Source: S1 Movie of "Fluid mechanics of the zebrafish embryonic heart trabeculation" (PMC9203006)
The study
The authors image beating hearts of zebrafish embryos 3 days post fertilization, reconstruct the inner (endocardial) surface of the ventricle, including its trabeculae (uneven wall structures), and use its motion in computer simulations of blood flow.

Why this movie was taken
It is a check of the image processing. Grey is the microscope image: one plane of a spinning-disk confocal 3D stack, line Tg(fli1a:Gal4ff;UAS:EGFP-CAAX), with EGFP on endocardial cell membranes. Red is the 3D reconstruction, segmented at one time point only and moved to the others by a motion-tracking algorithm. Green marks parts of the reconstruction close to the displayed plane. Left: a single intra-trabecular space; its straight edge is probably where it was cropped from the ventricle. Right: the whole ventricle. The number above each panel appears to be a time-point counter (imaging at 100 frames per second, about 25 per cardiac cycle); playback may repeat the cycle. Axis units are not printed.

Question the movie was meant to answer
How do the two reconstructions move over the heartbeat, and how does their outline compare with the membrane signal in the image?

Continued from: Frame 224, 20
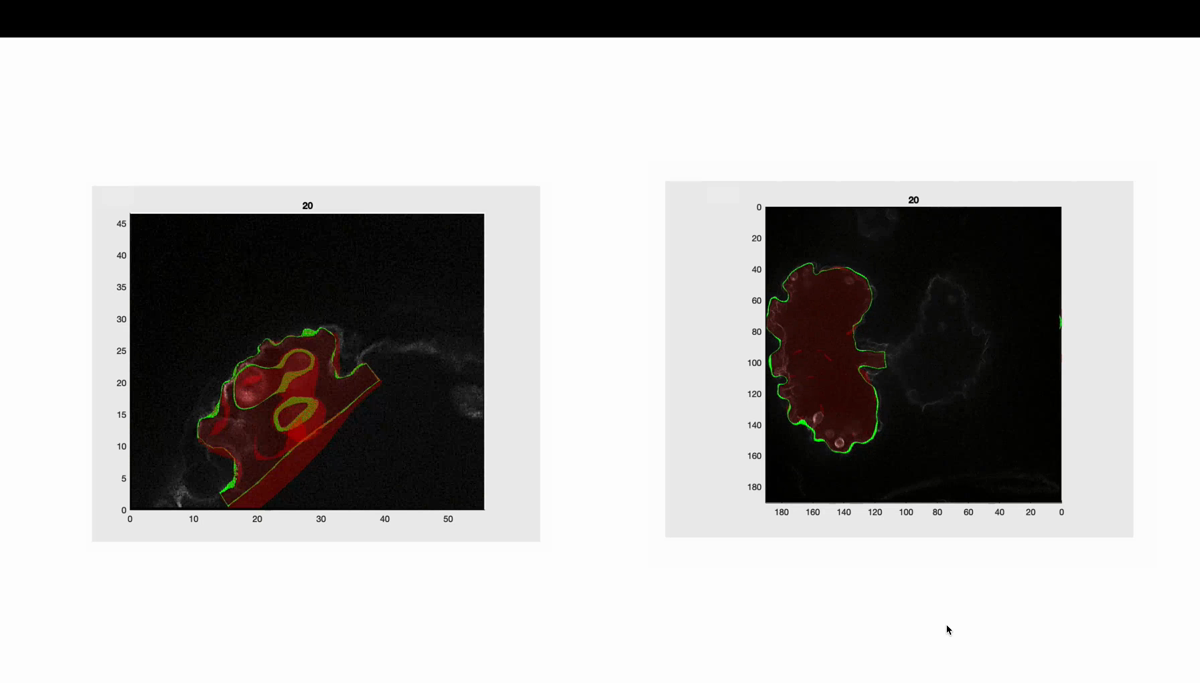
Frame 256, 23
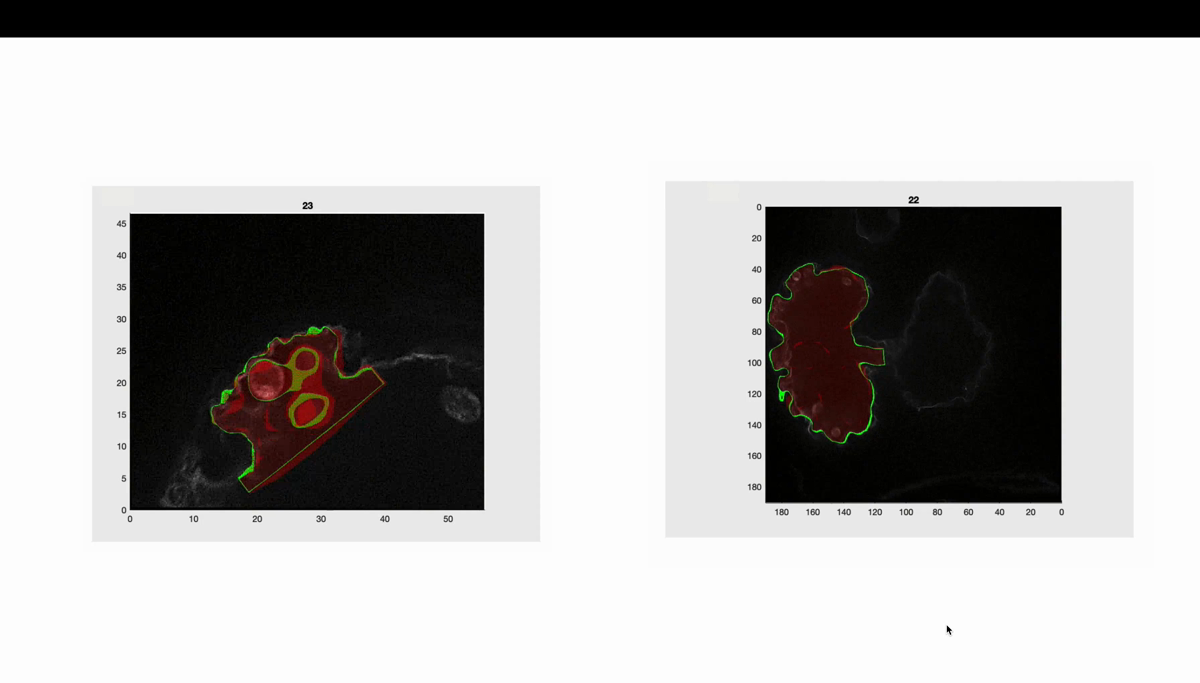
The ventricle is now contracting in earnest, and its muscle shortens the wall along its length while also narrowing it. In two time points the ventricular lining loses about another 6% of its long axis, almost all at the end with the round cells, where the lobes crumple into deeper scallops, and its body narrows by about 4%; the outline loses about a tenth of its area. The neck barely moves, while the atrium becomes larger and rounder, as expected for continued refilling. The remaining round cells move inward about as far as the nearby wall, which fits their being attached to it.

The small recess narrows along the wall by roughly an eighth, at a steady rate over three time points, yet it keeps its depth. It is therefore probably being squeezed from the sides rather than flattened. Its in-plane area falls, the best hint yet of local emptying, but the projected strip beyond the cropped edge also thins, so tilt contributes. The oval profile rounds up and closes off from the upper ring as bright EGFP-CAAX membrane fills it, so tracking fits well there but remains loose beside the upper notch.

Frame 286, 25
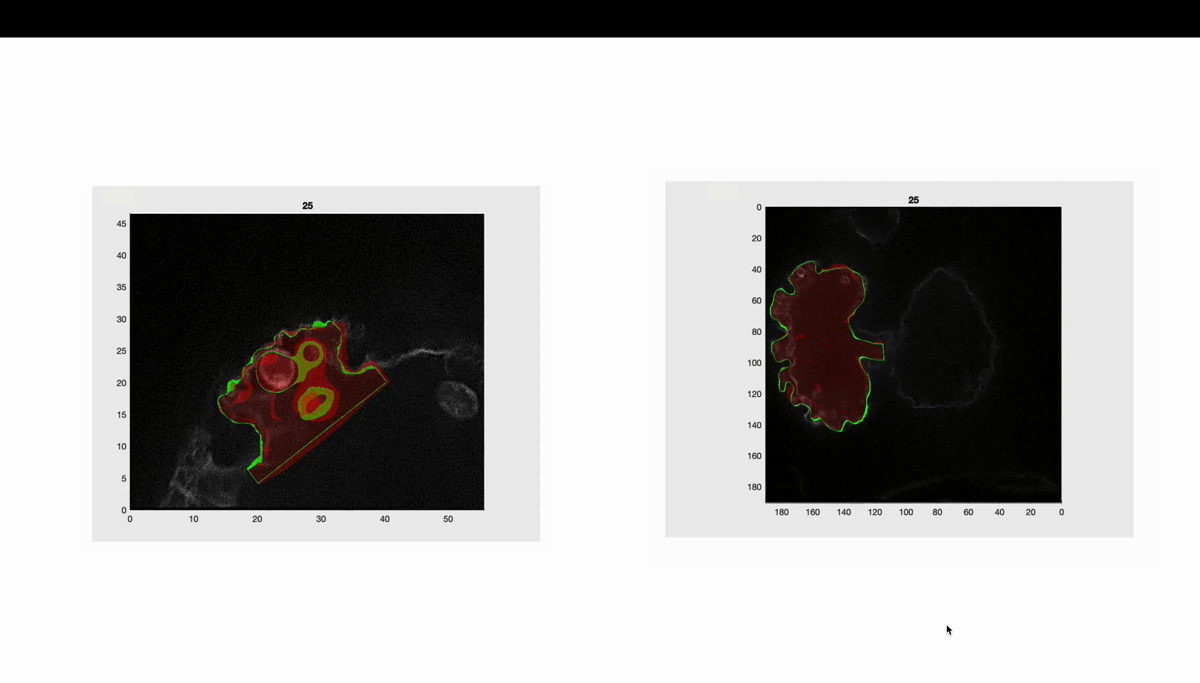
Ventricular systole continues, and its muscle shortens and narrows the chamber together. The ventricular lining loses about another 5% of its long axis over three time points, mostly from the end with the round cells, with deeper scallops there. Its waist narrows by a similar proportion, so the outline loses about a tenth of its area, more slowly than in the interval before; the neck stays put. The atrium becomes wider and fuller, as expected if it refills while the ventricle ejects. Most round cells at the shortening end give way to haze as they leave the plane.

The small recess narrows again along the wall, its cropped edge by about 5%, but keeps its depth. Both strut openings shrink within thicker bands while the oval profile keeps its size, so the plane probably cuts those sleeves more obliquely; squeezing could contribute.

The outlines now nearly match those at time point 1, so the roughly 25-point cycle probably closes here. Systole then began around time points 18 to 19, and the movie opened in mid-systole.

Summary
The zebrafish ventricle and atrium fill and empty in turn. Unlabelled heart muscle drives this, and the EGFP-CAAX-labelled endocardium reports it because the lining is carried by the muscle. The time points form one cycle, since the outlines at 25 nearly match those at 1. Read as a loop, ventricular systole begins around 18–19. The lining shortens by about 15% and narrows together through 25/1. It then narrows further on its atrial side until about 9–10, when its outline is about a third smaller in area than at 16. Meanwhile the atrium refills and is largest at 11–12. The ventricle then relaxes. Between 13 and 16 the atrium shrinks and crumples while the ventricle lengthens and widens, best explained by atrial contraction completing filling. Blood is unlabelled here, but a two-colour movie of the same heart shows gata1-labelled cells streaming into the ventricle at the matching stage.

The small recess is the outer lobe at one end of this ventricle, seen in the same plane. It is mostly carried with the wall. Its cropped edge is shortest at 4, lengthens by nearly a third to 17–18 and shortens by roughly a fifth by 25, in step with the ventricle. The strut profiles that vanish and return are best read as one trabecular network moving through the imaging plane.

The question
Partly answered. Both reconstructions move smoothly through the beat and return to their starting shape. Their outlines broadly follow the endocardial membrane, but not equally at all phases. Near end-systole (8–13) the membrane on the atrial side lies inside the contour, by up to 6–7 µm at 11. From 17 to 24 it lies about 2–4 µm outside along parts of the same wall, and also outside the recess's outer wall at 17–18 and upper notch at 20–23. The tracked surface therefore probably understates end-systolic narrowing locally, and a simulation driven by it would inherit that error. One plane cannot fully separate tracking error from membrane at another depth, nor show volume change, so recess emptying remains unproven.

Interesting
1. The ventricle shortens and narrows together (19–25), then keeps narrowing on its atrial side while its long axis re-lengthens by about 5% (2–9). Staged activation, or the ends relaxing first, could do this. Confidence is moderate, because rotation could mimic it. Volumetric imaging with calcium and muscle reporters would test it.

2. Round EGFP-positive cells sit at the ventricle's ends, clearest at 16–18, and the atrium shows similar profiles at 14–20. In the two-colour movie several ventricular ones also carry gata1, and they return to the same sites a beat later, so they are probably attached blood-forming cells, as described elsewhere (PMC11366026). Confidence is high that they are cells, and moderate for attachment. Tracking them over hours would show whether they arise from the endocardium.

3. The bright oval in the recess changes size little while the recess narrows around it (18–25). It is about the size of those cells, so it may be a cell treated as solid rather than a stiff strut. Confidence is low; a muscle reporter would separate them.

